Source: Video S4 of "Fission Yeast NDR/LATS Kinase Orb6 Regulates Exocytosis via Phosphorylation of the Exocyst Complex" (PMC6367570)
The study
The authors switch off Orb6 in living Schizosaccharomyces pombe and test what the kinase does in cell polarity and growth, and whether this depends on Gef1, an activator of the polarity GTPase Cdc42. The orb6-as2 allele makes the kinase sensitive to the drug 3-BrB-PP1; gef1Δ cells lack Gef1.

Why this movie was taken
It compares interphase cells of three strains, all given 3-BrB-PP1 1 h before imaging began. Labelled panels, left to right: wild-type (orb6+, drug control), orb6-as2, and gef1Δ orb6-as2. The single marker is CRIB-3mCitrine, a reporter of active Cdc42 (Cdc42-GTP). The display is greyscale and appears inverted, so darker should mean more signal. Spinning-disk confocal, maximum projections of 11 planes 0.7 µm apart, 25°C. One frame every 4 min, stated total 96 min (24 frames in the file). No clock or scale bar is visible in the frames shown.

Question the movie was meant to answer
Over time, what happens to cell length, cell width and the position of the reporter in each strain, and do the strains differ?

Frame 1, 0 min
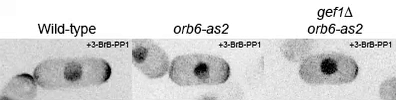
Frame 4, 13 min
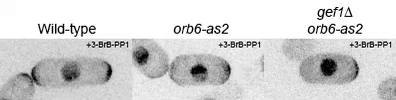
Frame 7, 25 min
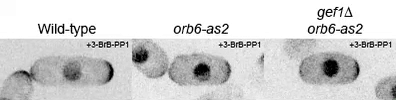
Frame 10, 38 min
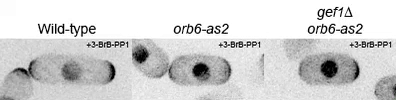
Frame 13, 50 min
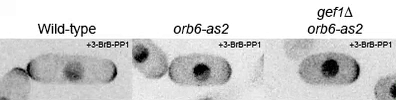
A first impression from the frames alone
Active Cdc42 persists at mutant tips while elongation nearly stops. Seen: the gef1Δ orb6-as2 cell holds a clear CRIB cap for much of the movie (for example about 42 to 63 min) and the orb6-as2 cell keeps a fluctuating band, yet both outlines stay almost the same length while the wild-type cell grows by about a third. Known: Cdc42-GTP normally directs exocytosis and wall growth at tips, and Orb6 also has outputs separate from Cdc42. Inference: Orb6 inhibition may block a step after, or parallel to, Cdc42 activation, such as exocyst or wall synthase delivery or translation. The caps are also fainter than in wild-type, so activity below a growth threshold remains possible.

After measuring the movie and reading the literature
Polarity caps persist while tip growth stops
When the kinase Orb6 is switched off, yeast cells keep a (weaker) 'grow here' signal, active Cdc42, at their tips but almost stop getting longer, which is what the authors of the movie already reported.

A fission yeast cell normally grows where Cdc42 is active. The first reader noticed that, with Orb6 off, the active-Cdc42 cap stays at the tip yet the cell hardly lengthens.

The test that would settle the cause, calibrated cap strength against growth in the same cell, cannot be run on these display-scaled movies. The rough version leans against the claim: cap-to-cytoplasm ratios average 2.0-4.1 in six inhibited cells of Video S1 and 5.4-7.4 in five growing drug-treated wild-type cells of Video S2. Weaker caps may therefore contribute.

The observation itself holds. Here 2 of 2 mutant cells keep CRIB at a tip (2.7 and 2.6 times cytoplasm; side cortex 1.1 and 1.0) while gaining 2.7% and 3.4% in length; the one wild-type cell gains 30%. The gef1Δ cell has essentially one cap, fading to 1.5 by the last frame. Frames are not duplicated and one brightness step does not alter lengths.

It repeats in Video S1 outside mitosis: 4 of 4 orb6-as2 cells and 2 of 2 measurable gef1Δ orb6-as2 cells keep a cap with 0.2-2.5 px/h elongation. In Video S2, 5 of 6 cells elongate at 6.4-16.8 px/h; the sixth could not be measured. Newborn orb6-as2 cells did lengthen by 4-5% per hour, but widened equally, so they swell. One older cell lengthened 1.5% per hour without measurable widening, so elongation is near zero, not strictly zero. Around mitosis the caps vanish and return.

The best explanation is a block in secretion after, or beside, Cdc42 activation. Seen: Bgs4 leaves tips in both backgrounds. Shown by the paper: enzyme secretion almost stops in both mutants and Psy1 recovers poorly at orb6-as2 tips (Figure 3), Bgs4 is lost (Figure 2), exocyst falls at tips (Figure 6) but not in drug-treated wild-type (Figure S4). Untested: whether weaker caps help cause this, and which step fails. Phosphomimetic Sec3 and Sec5 do not restore elongation; the authors propose several targets together.

None of this is new. The source paper uses these very cells in Figure 1D, saying they 'do not elongate, despite Cdc42-GTP enrichment at cell tips', calls it surprising, and quantifies elongation in 39-46 cells per strain. The nearest other paper opened, PMC5106388, keeps tip CRIB with declining elongation in latrunculin-treated sty1Δ cells. Nothing in the claim is left as new.

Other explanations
1. Cap activity below a growth threshold. For: strong-tip ratios do not overlap as cell means (2.0-4.1 in 6 inhibited cells vs 5.4-7.4 in 5 growing wild-type cells), and the same holds in the main movie. Against: one late-interphase orb6-as2 cell kept 4.1 (3.4-5.3) while gaining only 1.4 px/h, whereas the slower wild-type cell, 5.4 (3.0-6.5), gained 6.4 px/h; in grey excess mutant and wild-type-left caps match; the secretion block is large. Different fields, uncalibrated. About 15% as main cause; contribution not excluded. 
2. Sts5-dependent translational repression (PMC5011436). For: Orb6 restrains Sts5. Against: sts5Δ does not rescue cell rounding or CRIB mislocalisation, and Bgs4 goes within 12-15 min, fast for loss of protein synthesis (inference). Its effect on elongation was not tested in the passages read. About 8% as main cause. 
3. Ectopic Gef1 activity redirecting growth. Against: gef1Δ orb6-as2 arrests too (Fig 1E) without ectopic CRIB (Fig S1D, 0 of 82 cells as plotted). Under 2%. 
4. Drug toxicity. Against: 5 of 6 drug-treated wild-type cells of Video S2 elongate, plus the one here. Under 1%. 
5. Mitotic arrest of growth. Against: both mutant cells keep one interphase nucleus; Bgs4 loss also in hydroxyurea-arrested cells (Fig 2C). Under 2%.

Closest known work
PMC6367570 (source; opened): same cells, same observation, same interpretation. Left as new: nothing in the claim; only my uncalibrated cap/cytoplasm ratios. 
PMC5106388 (opened in passages): same CRIB-3mCitrine probe; sty1Δ cells in latrunculin keep tip CRIB and go on elongating, with elongation declining over time while CRIB stays. Different perturbation, actin removed, no Orb6. 
PMC5011436 (opened in passages): Orb6 promotes polarised growth through Sts5, genetically separable from Cdc42; not persistent tip CRIB with arrested growth. 
PMC3386988 (opened in passages): Sec3/Exo70 place exocyst at poles; Sec3 depends on PIP2 and Cdc42; no Orb6. 
PMC3797800 (opened in passages): Ras1, pheromone and CRIB; not the same. 
PMC6080602, PMC10914512, PMC3357421 (search abstracts only): related polarity or Orb6 work.

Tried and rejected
Two segmentations of the main movie were discarded: a check cropped off the tops of cells, a check fused cells with neighbours. First Video S1/S2 pass split or fused some cells; replaced by tracking with area and distance checks. In a check, not counted: gef1Δ pre-mitotic cell (0.7±2.4 px/h) and wild-type cell c (-0.4±1.9 px/h, segmentation unstable). Also weak: orb6-as2 cell D kept 9 of 17 frames, wild-type d 11 of 23. Against a strict 'stops': newborn orb6-as2 cells still gained 3.9 and 4.7 %/h in length, but similarly in width (4.4 and 4.1 %/h), so swelling; cell C lengthened 1.5 %/h with no measurable widening (0.15±0.19 px/h), so slight elongation cannot be ruled out there. Against persistence: tip CRIB vanishes around mitosis in both strains of Video S1 and returns, and the gef1Δ lower daughter has a weak cap (2.0). Per-tip displacement was not fitted because movies are rigidly registered (StackReg).

